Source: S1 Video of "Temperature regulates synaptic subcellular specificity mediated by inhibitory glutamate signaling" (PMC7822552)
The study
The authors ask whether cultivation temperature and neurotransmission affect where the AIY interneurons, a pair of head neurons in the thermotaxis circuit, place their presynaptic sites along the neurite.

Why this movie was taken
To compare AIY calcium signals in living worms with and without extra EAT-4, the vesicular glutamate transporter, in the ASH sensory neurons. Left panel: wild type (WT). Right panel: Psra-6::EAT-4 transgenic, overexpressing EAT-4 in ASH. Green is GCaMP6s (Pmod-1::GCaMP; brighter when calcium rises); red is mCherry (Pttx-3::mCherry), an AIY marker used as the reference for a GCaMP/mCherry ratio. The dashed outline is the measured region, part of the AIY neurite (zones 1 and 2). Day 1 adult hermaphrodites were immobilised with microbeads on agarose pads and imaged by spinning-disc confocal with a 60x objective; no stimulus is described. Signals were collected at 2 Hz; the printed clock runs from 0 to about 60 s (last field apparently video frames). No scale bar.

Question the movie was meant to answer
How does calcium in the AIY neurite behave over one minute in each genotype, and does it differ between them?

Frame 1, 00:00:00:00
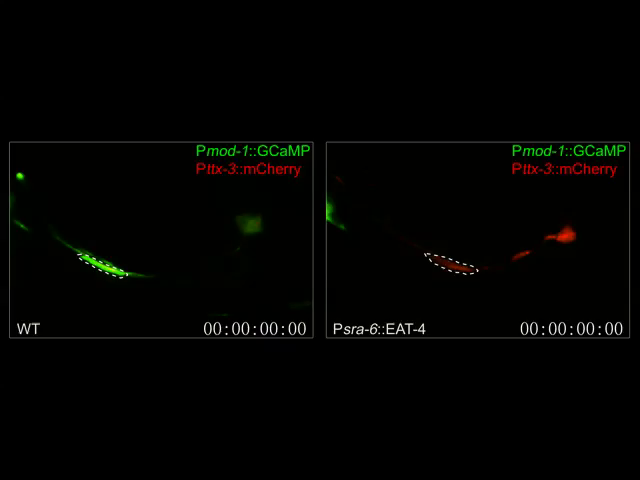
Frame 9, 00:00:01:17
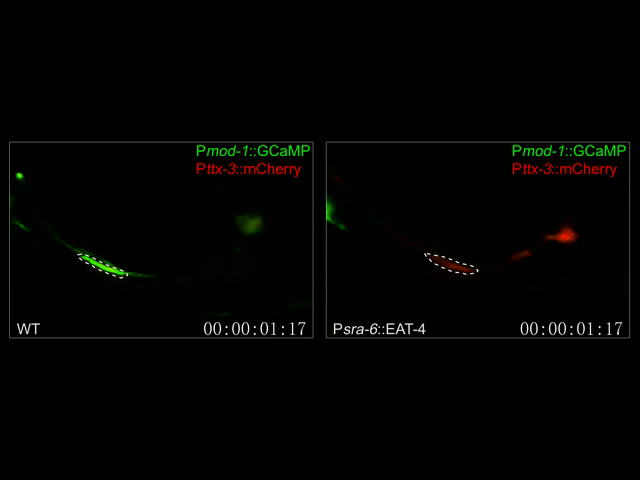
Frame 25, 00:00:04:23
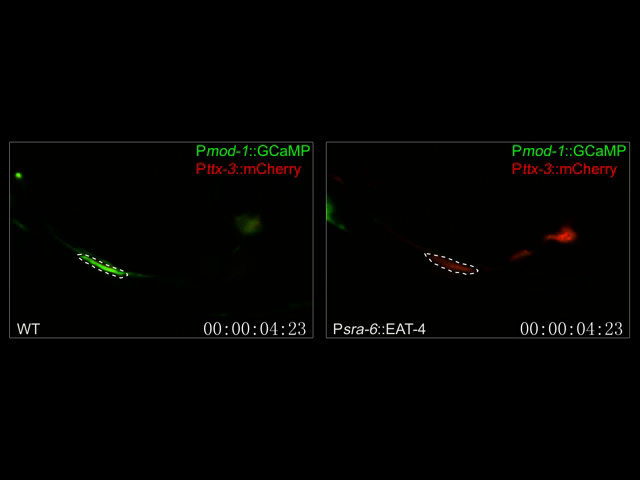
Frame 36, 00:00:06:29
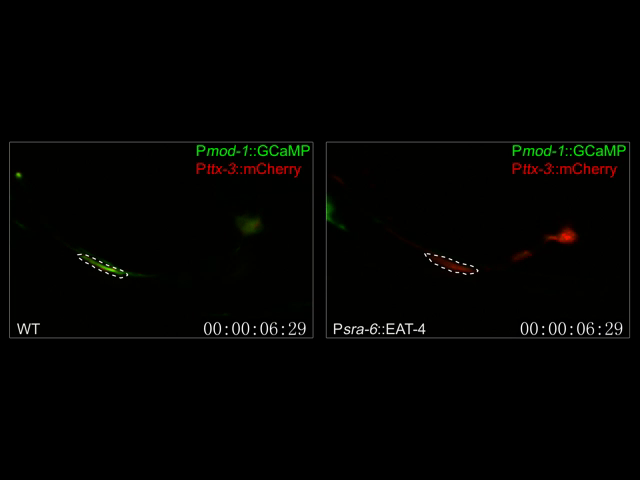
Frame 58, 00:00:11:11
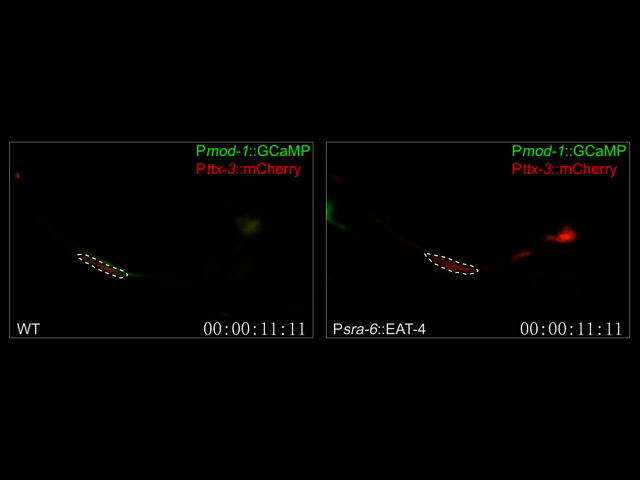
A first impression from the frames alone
AIY enters its high-calcium state six times in the wild-type worm but twice in the EAT-4 worm, while the EAT-4 episodes stay strong. In the frames, wild type starts high and re-enters the high state at about 13.2, 20.6, 29.6, 41.6 and 47.6 s, with no described stimulus. The EAT-4 worm does so only at about 31 and 56 s, and each time GCaMP clearly overtakes mCherry. This suggests that extra glutamate release changes how often AIY switches on, rather than scaling a graded calcium level. A time-averaged GCaMP/mCherry ratio would merge event rate, event size and decay. The gaps of about 6-12 s argue against a regular pacemaker. One worm per genotype cannot establish a genotype effect.

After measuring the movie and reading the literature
Extra glutamate makes AIY calcium flashes rarer
In this one-minute movie the neurite of a normal worm's AIY neuron shows six calcium episodes (one already under way at the start) and that of a worm with extra glutamate transporter in the ASH neurons shows two; the source paper already reports fewer episodes of unchanged size, with 22 and 18 worms.

First, what could not be tested: no movie shows calcium in glc-3/glc-4 mutants, with ASH silenced, or with motor neurons recorded, so the cause is open. The movie holds one worm per genotype, and six versus two episodes gives p=0.29; alone it shows no genotype effect.

The observation is real. AIY is a head interneuron that receives inhibitory glutamate. In the wild-type neurite one calcium episode is under way at frame 1 and five more begin at 13.2, 20.6, about 29.7, 41.6 and 47.6 s; in the EAT-4 worm two begin, at about 31.2 and 56.2 s. Counting on the ratio instead of green gives the same onsets from 20 to 40% of range; on green alone the smaller, later wild-type events drop out at 30-40%. Events appear at the same times along the distal neurite, but no onsets were detected in the somata. The neurite hardly moves and the background is flat.

The interpretation is partly supported, and already published. The text says frequency was dramatically reduced while amplitude was not affected. Fig 4I plots these same peaks. Reading the Fig 4J dots gives means of 5.5 in 22 wild-type and 2.4 in 18 EAT-4 worms, p=0.0007. The ranges overlap: 13 of 22 wild-type worms have five events or fewer, as all EAT-4 worms do, and 5 of 18 EAT-4 worms have none. The amplitude result therefore covers 13 of 18 EAT-4 worms. The Methods score frequency and amplitude separately, so the concern about a time-averaged ratio does not apply.

Measurements against a pure change in frequency: peak ratios here are lower in EAT-4 (2.2-2.5 versus 3.2-3.9), though wild-type green clips and red shifts at some onsets. The ratio between events is lower in EAT-4, although wild type ends at the same level (0.17). Later wild-type transients decay faster (half-decay 1.2-2.0 versus 2.2-2.4 s), but its first episode lasted longer than either EAT-4 event. Four intervals cannot settle whether there is a pacemaker.

Mechanism is inference: the induced synapse phenotype needs ASH and both receptors, and EM shows an ASH-to-AIY contact. But AIY also follows motor state in immobilised worms (PMC8139836), so an indirect route is open. Inhibitory glutamate from AFD onto AIY was known (PMC7322292).

Verdict: a true observation that is the source paper's own result; nothing of the main claim is new.

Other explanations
1. Focus change or movement: against, the mCherry centroid wanders by 4 px or less over the minute and the background is flat; I did not test centroid against each onset. Red does change at some WT onsets (37 to 56), which fits channel bleed-through or compression, but is far smaller than the green jump. <3%.
2. Splicing, repeated frames or display scaling: against, each raw image is shown 2-3 times as expected from 2 Hz, and the peak times match Fig 4I. <3% for the counts; display clipping does distort amplitude.
3. Chance difference between two worms: cannot be excluded from the movie (p=0.29); unlikely as a general account given 22 versus 18 worms. About 5%.
4. Indirect route through motor or arousal state: AIY follows the motor circuit in immobilised worms and still does in eat-4(ky5) (PMC8139836). Untested here; about 30%, can coexist.
5. Graded baseline shift: for, the EAT-4 ratio is lower between events here and in Fig 4I (about 0.4 versus 0.7); against, WT reaches the same level in the movie at 57-60 s (0.17). May reflect unfinished decay or reporter levels. About 15% as a contributor.
6. Strain or transgene effect unrelated to glutamate: untested; about 10%.

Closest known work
PMC7822552 (source, opened): the same finding, the same two worms, plus the population statistics; nothing of the main claim is left as new. PMC8139836 (opened by passages): spontaneous AIY activity in immobilised worms at constant temperature, tied to motor state and still present in eat-4(ky5); no ASH overexpression. PMC7322292 (opened by passages): states that EAT-4-dependent glutamate from AFD inhibits AIY; different sensory neuron, thermal stimulus. PMC6894930 (abstract only): reliability of responses in AIA, a different neuron.

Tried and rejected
A first automatic outline mask kept only 26 WT pixels and inflated WT ratios; replaced by hand-drawn polygons. Amplitude comparison dropped: WT green clips and red shifts at onset. Pacemaker: four intervals (CV 0.30) are too few either to accept or reject one, so the reader's argument against it is weak. Slower decay in EAT-4: retested on unclipped pixels, holds for the later events but not against WT's first episode. Event counts retested on ratio instead of green: same counts.

